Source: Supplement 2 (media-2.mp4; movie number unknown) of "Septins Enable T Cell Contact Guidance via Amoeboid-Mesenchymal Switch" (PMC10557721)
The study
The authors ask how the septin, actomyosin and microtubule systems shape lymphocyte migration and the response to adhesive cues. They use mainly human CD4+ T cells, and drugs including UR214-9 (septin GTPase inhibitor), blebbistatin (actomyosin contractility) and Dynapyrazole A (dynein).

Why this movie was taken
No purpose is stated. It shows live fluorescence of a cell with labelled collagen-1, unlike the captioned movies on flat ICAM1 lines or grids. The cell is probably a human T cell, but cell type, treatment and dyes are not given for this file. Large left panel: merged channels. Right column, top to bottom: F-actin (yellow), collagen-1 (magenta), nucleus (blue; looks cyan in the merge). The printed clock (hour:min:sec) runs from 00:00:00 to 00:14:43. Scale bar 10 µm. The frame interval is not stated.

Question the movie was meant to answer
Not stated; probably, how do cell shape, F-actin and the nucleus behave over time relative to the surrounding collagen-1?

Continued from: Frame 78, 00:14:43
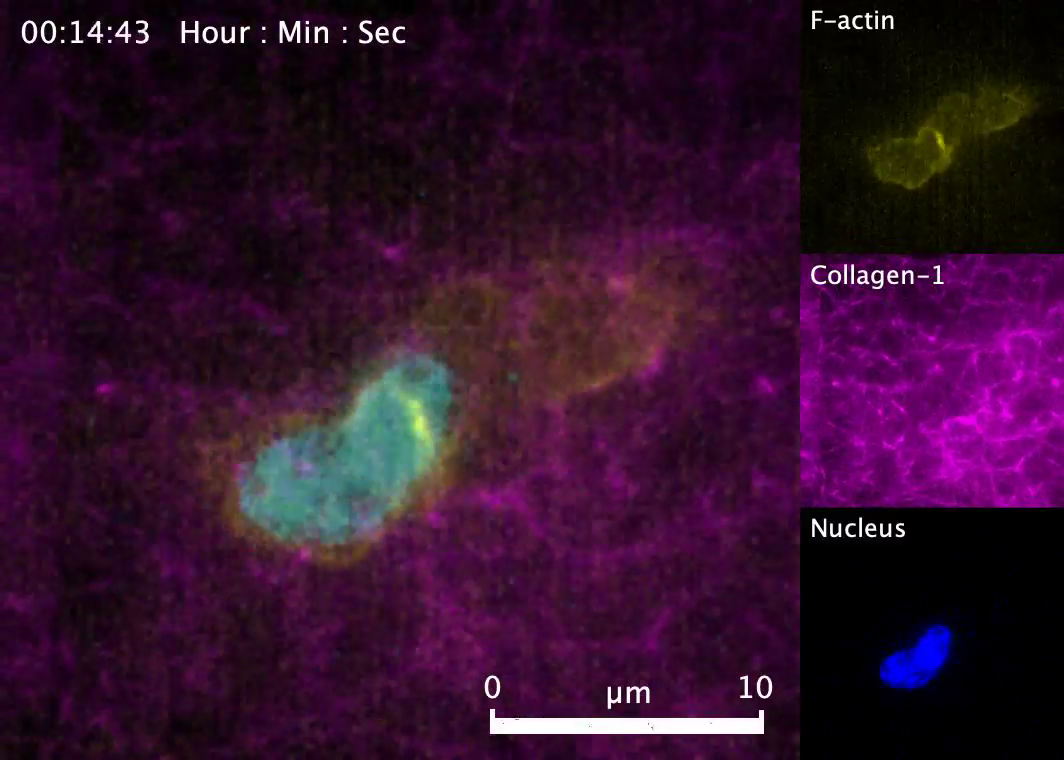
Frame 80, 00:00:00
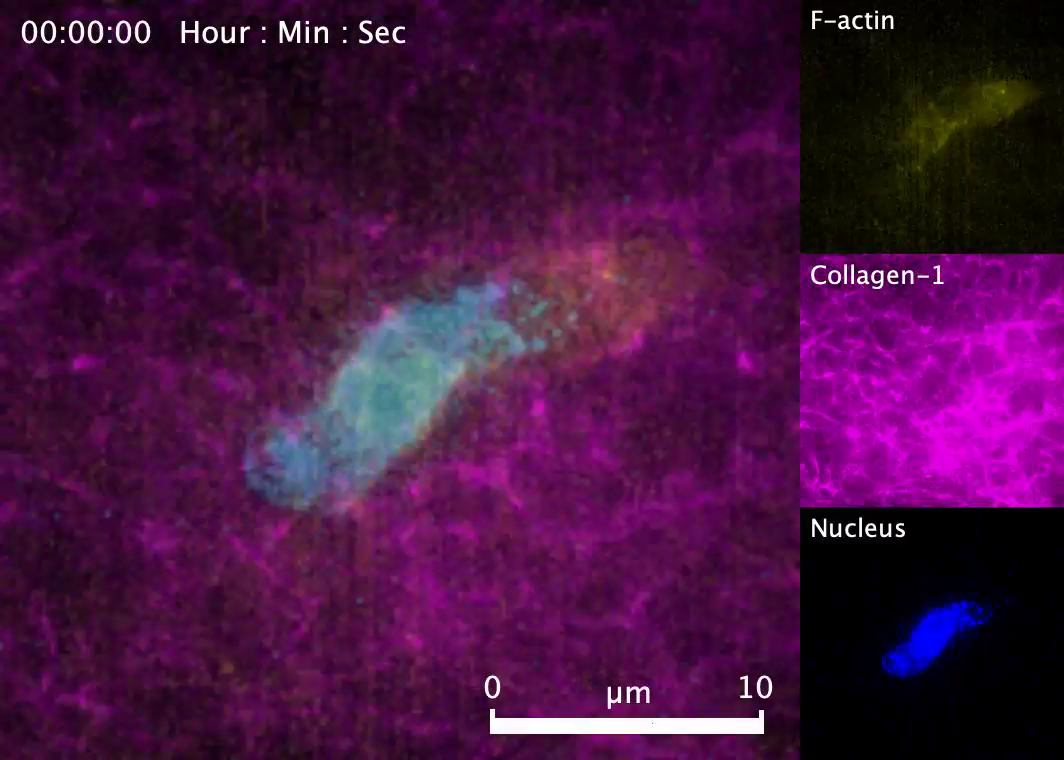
The movie has looped again to 00:00:00, so the long nucleus, its scattered puncta and the tail-weighted F-actin are the original state, not a recovery by the cell.

Set beside the end state, this start shows almost no F-actin around the nuclear lobe, whereas by 00:14:43 a continuous rim encloses it and reaches ahead of it. A living cell must have some cortex there, so the lobe's cortex was probably thin at first and was reinforced later. The tail's F-actin is nearly the same in both states, so the new cortex around the nucleus did not simply come from the tail.

The collagen fibres form the same network in both states, with gaps of roughly 2-4 µm, similar to or narrower than the nucleus; what disappears is a diffuse glow around them. That makes confinement plausible, although gaps in one image need not be the pores the cell meets in depth. Because the glow fades across the whole field while the fibres keep their arrangement, bleaching or less out-of-plane light is likelier than the cell clearing its matrix.

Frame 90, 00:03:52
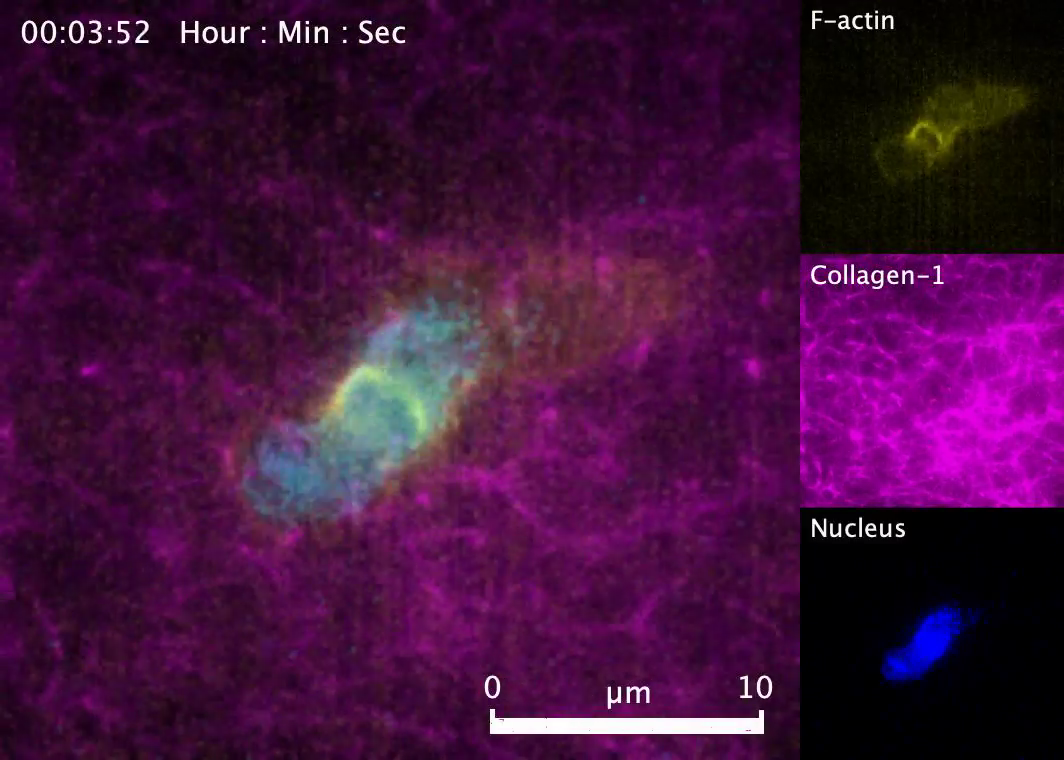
This is the same episode replayed, but it shows that the cell builds its arc as a structure distinct from its side cortex. At 00:01:33 the F-actin arc merges with the cortex along one nuclear flank and is strongest near that junction. By 00:03:52 its limb curls inward over the nucleus, while the flank cortex remains a separate, fainter edge. The arc therefore probably lies above or below the nucleus, perhaps where a contact presses on it, rather than tracing its outline.

The strongest F-actin moves to the opposite side, at the arc's crown, by 00:03:06, and the neighbouring nuclear cleft is clearest at 00:03:52. Cortex there may help pinch the nucleus, but one time step cannot establish cause, and the cleft was present at the start with little visible actin beside it.

A thin F-actin strand along the tail's edge at 00:03:06 has largely faded by 00:03:52, probably short-lived cortex, without tail retraction.

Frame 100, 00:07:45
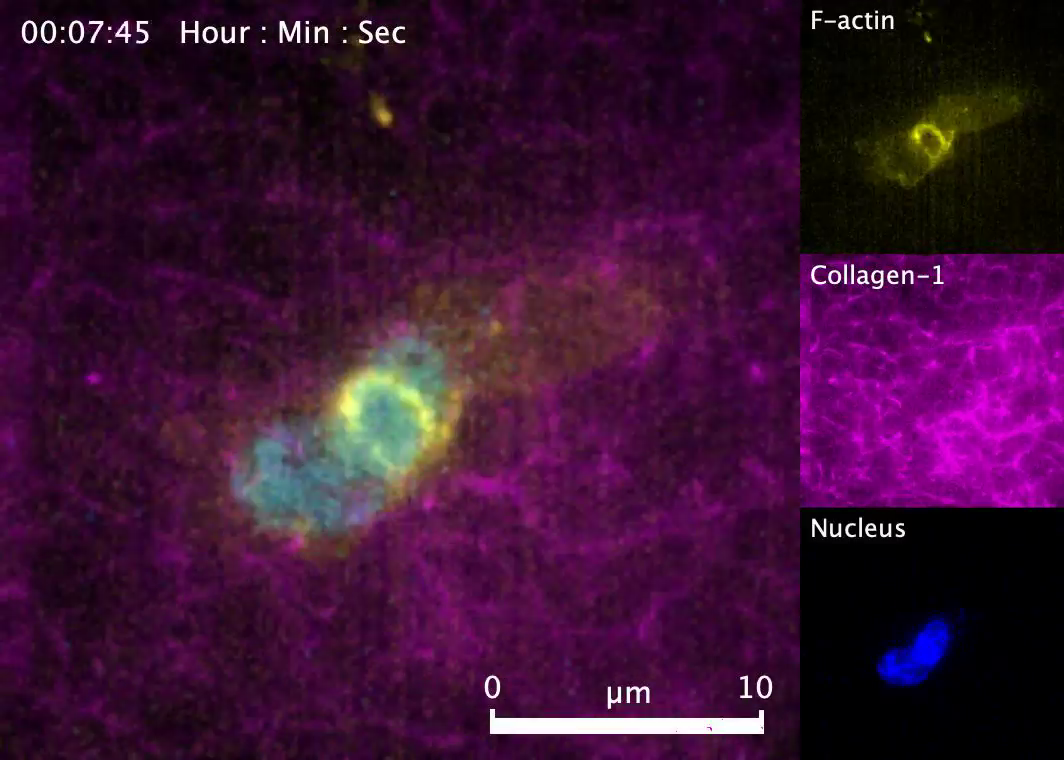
This is the same episode played again, and it shows the cell concentrating F-actin beside its nuclear cleft as the cleft deepens. The cleft-side limb is the brightest part of the arc by about 00:04:39, and the cleft is deepest, at about 1.2 µm, at 00:05:25. The limb stays prominent and brightens strongly again at 00:06:58, as the ring closes, but the cleft does not deepen further. Early on, actin here could help pinch the nucleus, or could gather where the cortex is already bent; one time step cannot separate these. The later brightening looks like reinforcement rather than further squeezing.

At 00:07:45 the cell also has a faint F-actin veil reaching roughly 2 µm or more beyond the lobe, on its outer flank. It may be a thin protrusion probing the matrix ahead of the nucleus, and so an earlier start to the front-edge activity I described at 00:11:37. The tail remains extended, so the cell still shows no coordinated advance.

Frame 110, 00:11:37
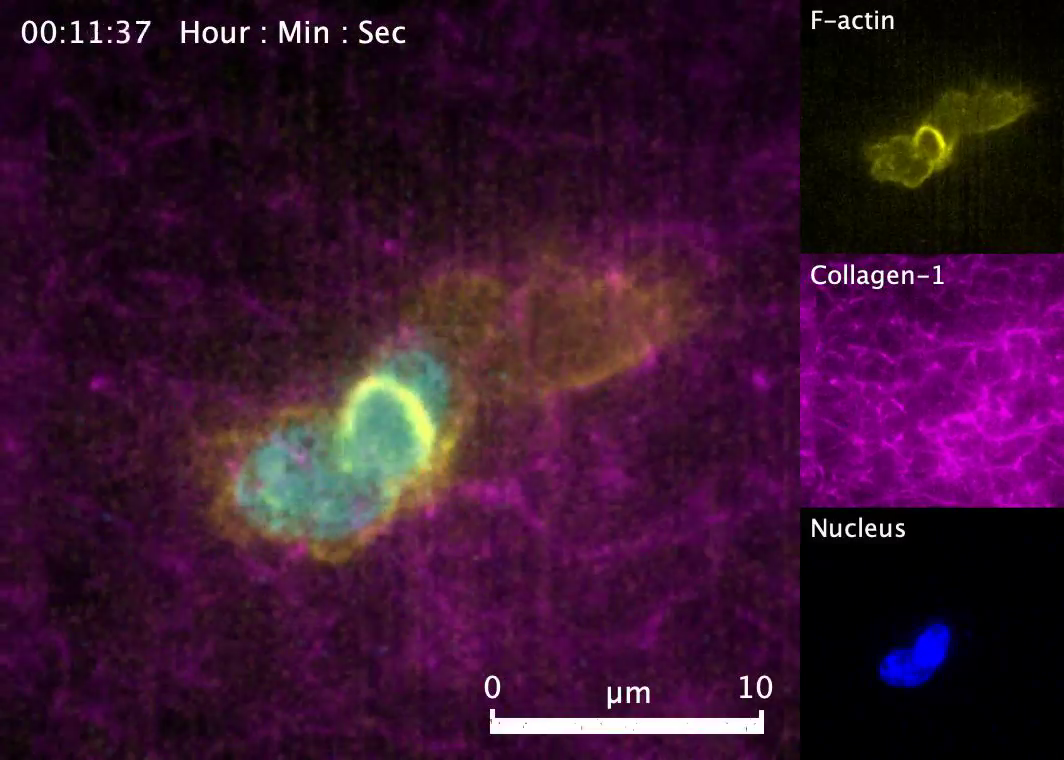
The cell is now reaching out at both ends, which helps explain why it goes nowhere. As its lobe-side F-actin rim spreads outward, its tail tip also appears up to about 1 µm farther out, while nearby collagen spots shift only about 0.2 µm. Brightening of a faint tail cortex could account for some of that gain. Migrating T cells generally need one dominant front and a retracting rear; here neither end wins, so calling one end the tail is only a positional label.

The ring also does not simply lose its lobe-facing side. Around 00:09:18-00:10:04 diffuse F-actin lies over the nucleus inside the arch, and it weakens by 00:11:37. The arch may therefore be the steep edge of a cup-shaped cortical fold, with its other wall sloping out of focus. That softens my claim of selective disassembly: tilting of the fold could also have opened the ring.

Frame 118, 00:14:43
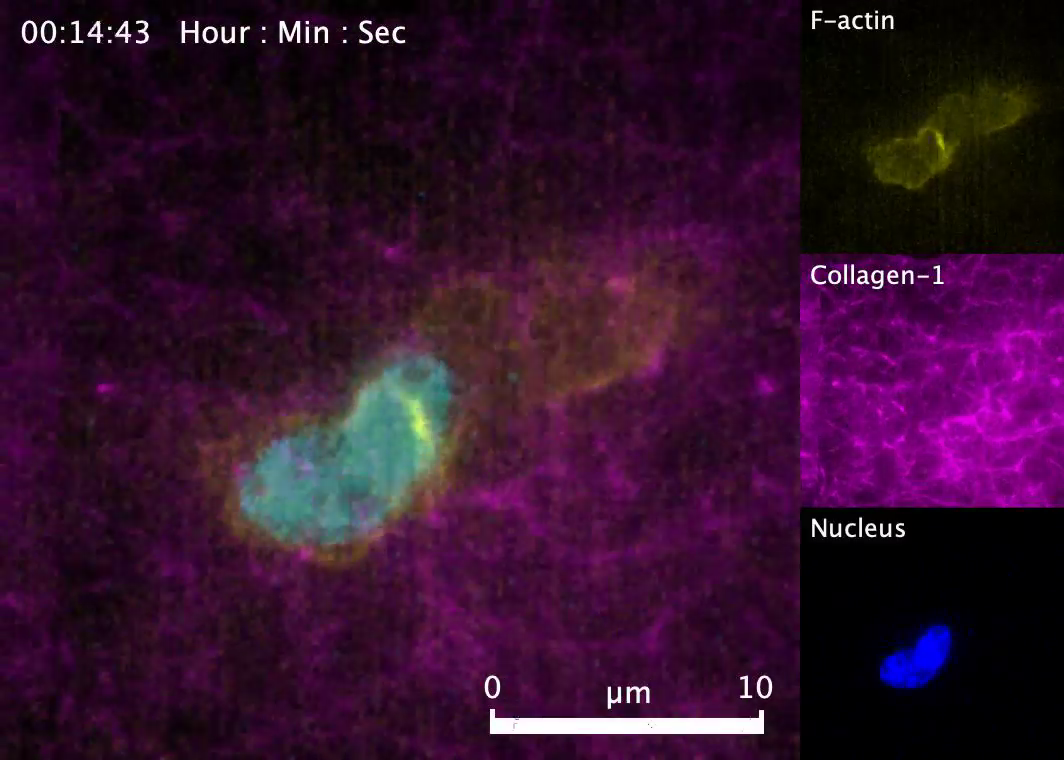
The cell dismantles its arch without visibly releasing tension. While F-actin fades from the cleft-side limb and crown, to about a third of its peak by 00:13:10 and nearly all by 00:14:43, the nearest collagen fibres keep their arrangement and distinct collagen spots shift only about 0.2-0.3 µm, at the same slow drift as before, with no recoil. The arch was therefore probably not pulling hard on those fibres, although load could have passed to fibres out of focus or stayed within the cell.

The remaining flank limb shortens in place rather than sweeping across the nucleus. This favours local turnover over the tilting fold I proposed, without excluding it. Just outside that limb, a separate patch of side cortex fades by about 00:13:10 while the limb persists, so the two actin layers probably turn over independently; uniform bleaching would not produce that order.

F-actin dims at both cell ends as well, and neither advances clearly. The slightly shallower nuclear cleft therefore marks local shape relaxation, not the start of migration.

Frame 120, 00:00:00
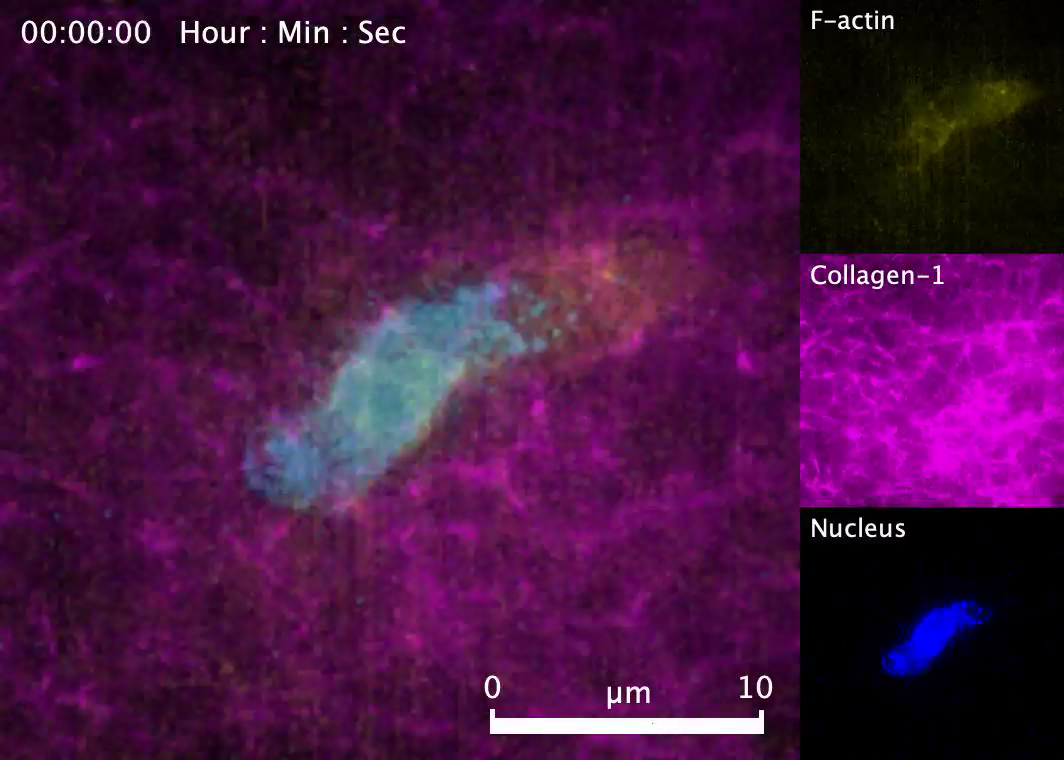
The movie has looped to 00:00:00, so the long nucleus with its spur and puncta reaching into the tail is the starting state again, not a re-extension.

Using the collagen as a reference sharpens the comparison with the end. The fibre network as a whole has drifted by about 1.2 µm. Relative to it, the nuclear rear ends up roughly 3.5-4 µm nearer the lobe, while the lobe tip gains only about 1 µm, and the nucleus covers about a quarter less area. The cell therefore mostly shortened and bent its nucleus, leaving cytoplasm enclosed by F-actin where the spur had been. Cortical squeezing or nuclear elastic recoil could do this, though tilting through depth could also shorten its outline and shrink its area.

The tail tip lies within a few tenths of a micrometre of where it started once drift is removed. The nucleus thus moved up inside a cell body whose rear stayed anchored or jammed, rather than being carried along by tail retraction.

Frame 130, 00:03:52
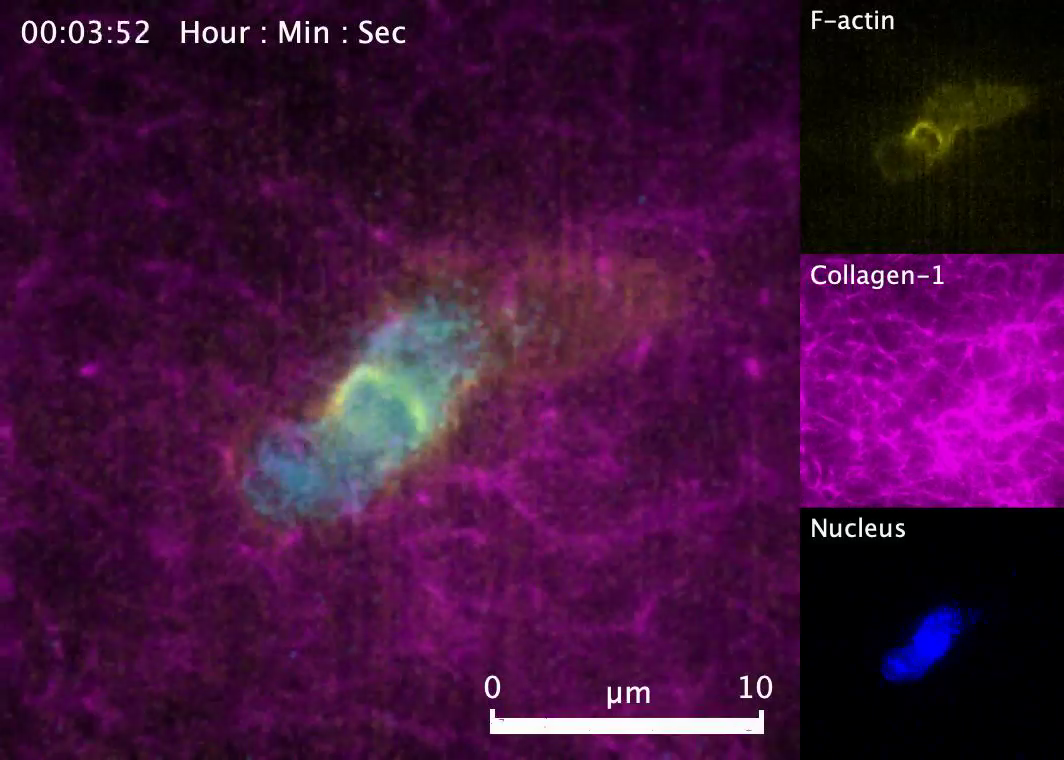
The replay shows the cell shifting its nuclear rear and lobe together. Between 00:01:33 and 00:03:06 the spur toward the tail thins and the nuclear rear draws in by about 1 µm, while the lobe pushes out by nearly as much; each then moves about 0.7 µm more by 00:03:52. Nearby collagen barely shifts. The nucleus is therefore being translated toward the lobe at close to 1 µm per minute, not yet shortened from one end. Pushing from behind, pulling at the lobe, or pressure inside the cell could all do this, and rotation through depth could contribute.

The F-actin arc does not travel with it: its crown stays within about 0.3-0.4 µm of the same place in the collagen, which is within measurement noise. An arc that stays put as the nucleus slides through fits cortex held at a fixed site in the matrix better than actin riding on the nucleus. The faint F-actin rim already stands beyond the lobe, so the lobe is entering a pocket the cell had opened before the nucleus moved.

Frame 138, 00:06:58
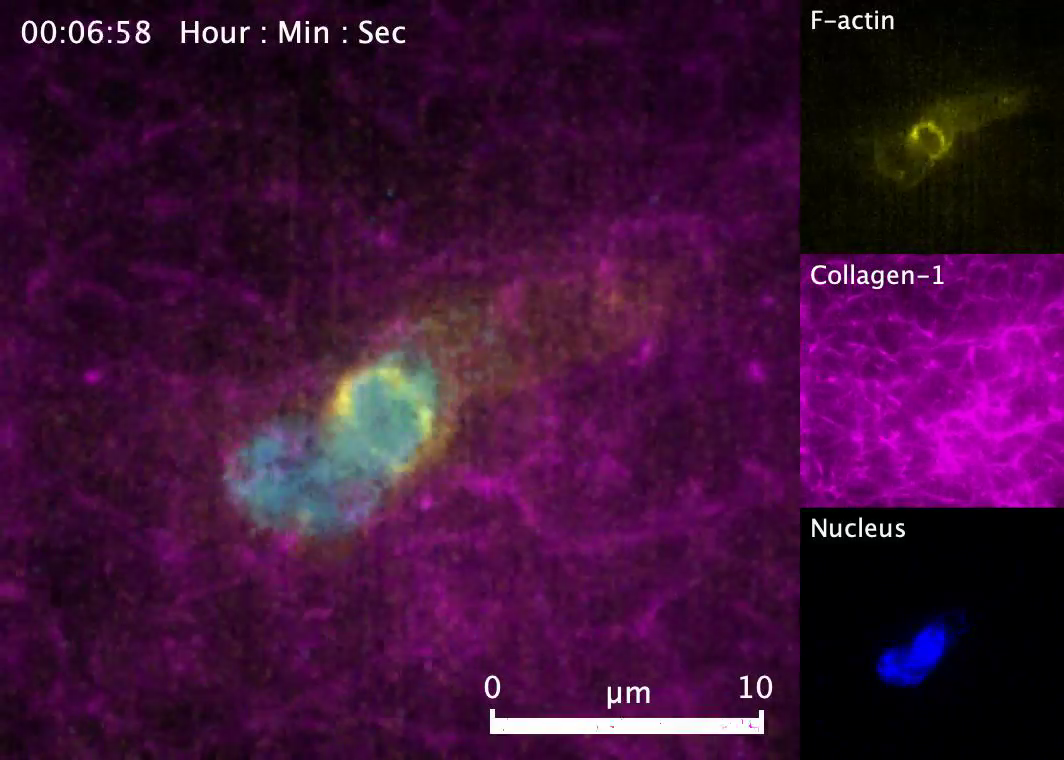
The cell draws its nuclear rear up to the actin arc instead of carrying the arc along with it. At 00:03:52 about 3-4 µm of nucleus lies on the tail side of the crown. Most of that is gone by 00:05:25, and by 00:06:58 the closing ring sits within about 1 µm of the nuclear rear. The crown hardly moves, and nearby collagen shifts only about 0.2 µm. The lobe moves out about 0.5 µm by 00:04:39 and then stops, while the rear keeps coming until 00:06:58, so the nucleus now shortens against a halted front.

The tail also slims over these minutes, from nearly 5 to about 3.5 µm, mostly along one flank, while its tip stays extended. The cell may be squeezing cytoplasm and nucleus toward the lobe by lateral cortical contraction rather than pulling in the tip, which would fit compression from behind. Fading F-actin, or rotation through depth, could exaggerate the narrowing.

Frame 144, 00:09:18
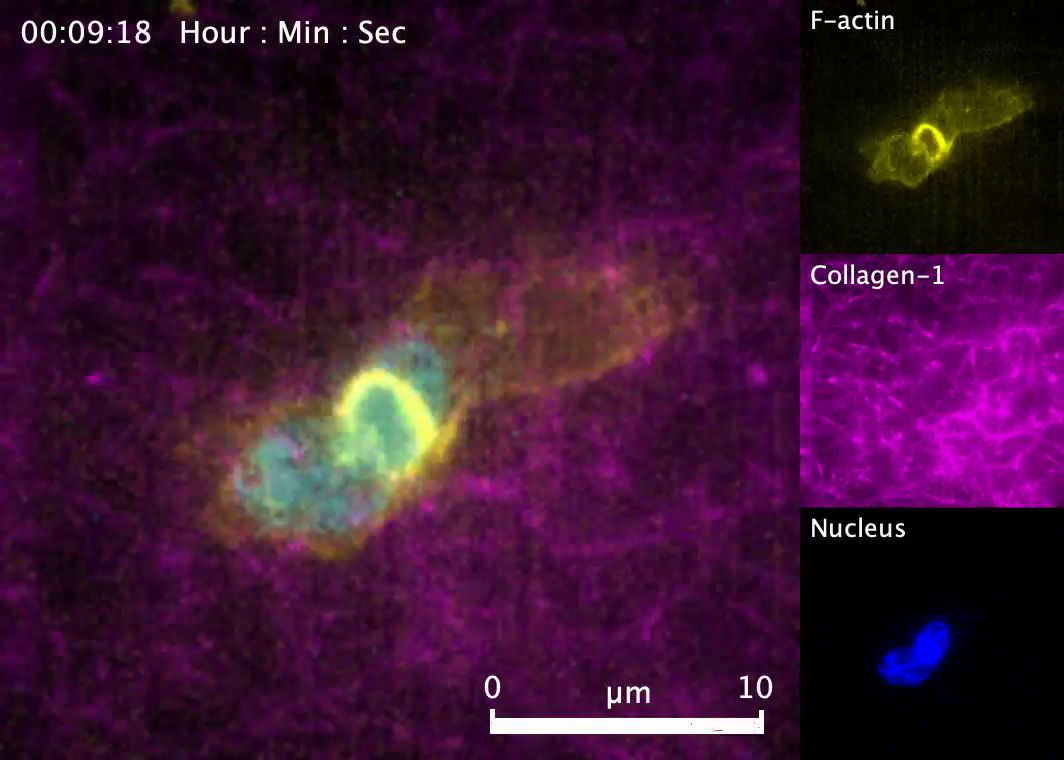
The cell consolidates its ring into a denser, one-sided actin arch. The beaded, uneven F-actin of 00:06:58 becomes a smooth, nearly continuous band by 00:08:31 and brightens further by 00:09:18, to about twice its earlier signal along the flank, while its lobe-facing side breaks up. The arch hardly moves or narrows, and its band stays about 0.8 µm wide, so this probably reflects filament assembly or bundling, perhaps with myosin, rather than constriction. A separate F-actin strand thickens along the adjacent flank and converges with the arch's lower limb, suggesting that the two cortical layers may join there.

F-actin also spreads up to roughly 2-3 µm ahead of the lobe, but the lobe itself barely follows.

The tail widens again from about 3.5 to nearly 5 µm and gains a sharper edge, and the nuclear rear slips back about 0.6 µm at 00:07:45, to more than 1 µm beyond the crown, and stays there. The lateral squeezing I proposed was therefore largely reversed, and only part of the nucleus's approach to the arc was undone with it. The nucleus is probably held mainly by its own shape and the matrix, not by continued pressure from the tail.

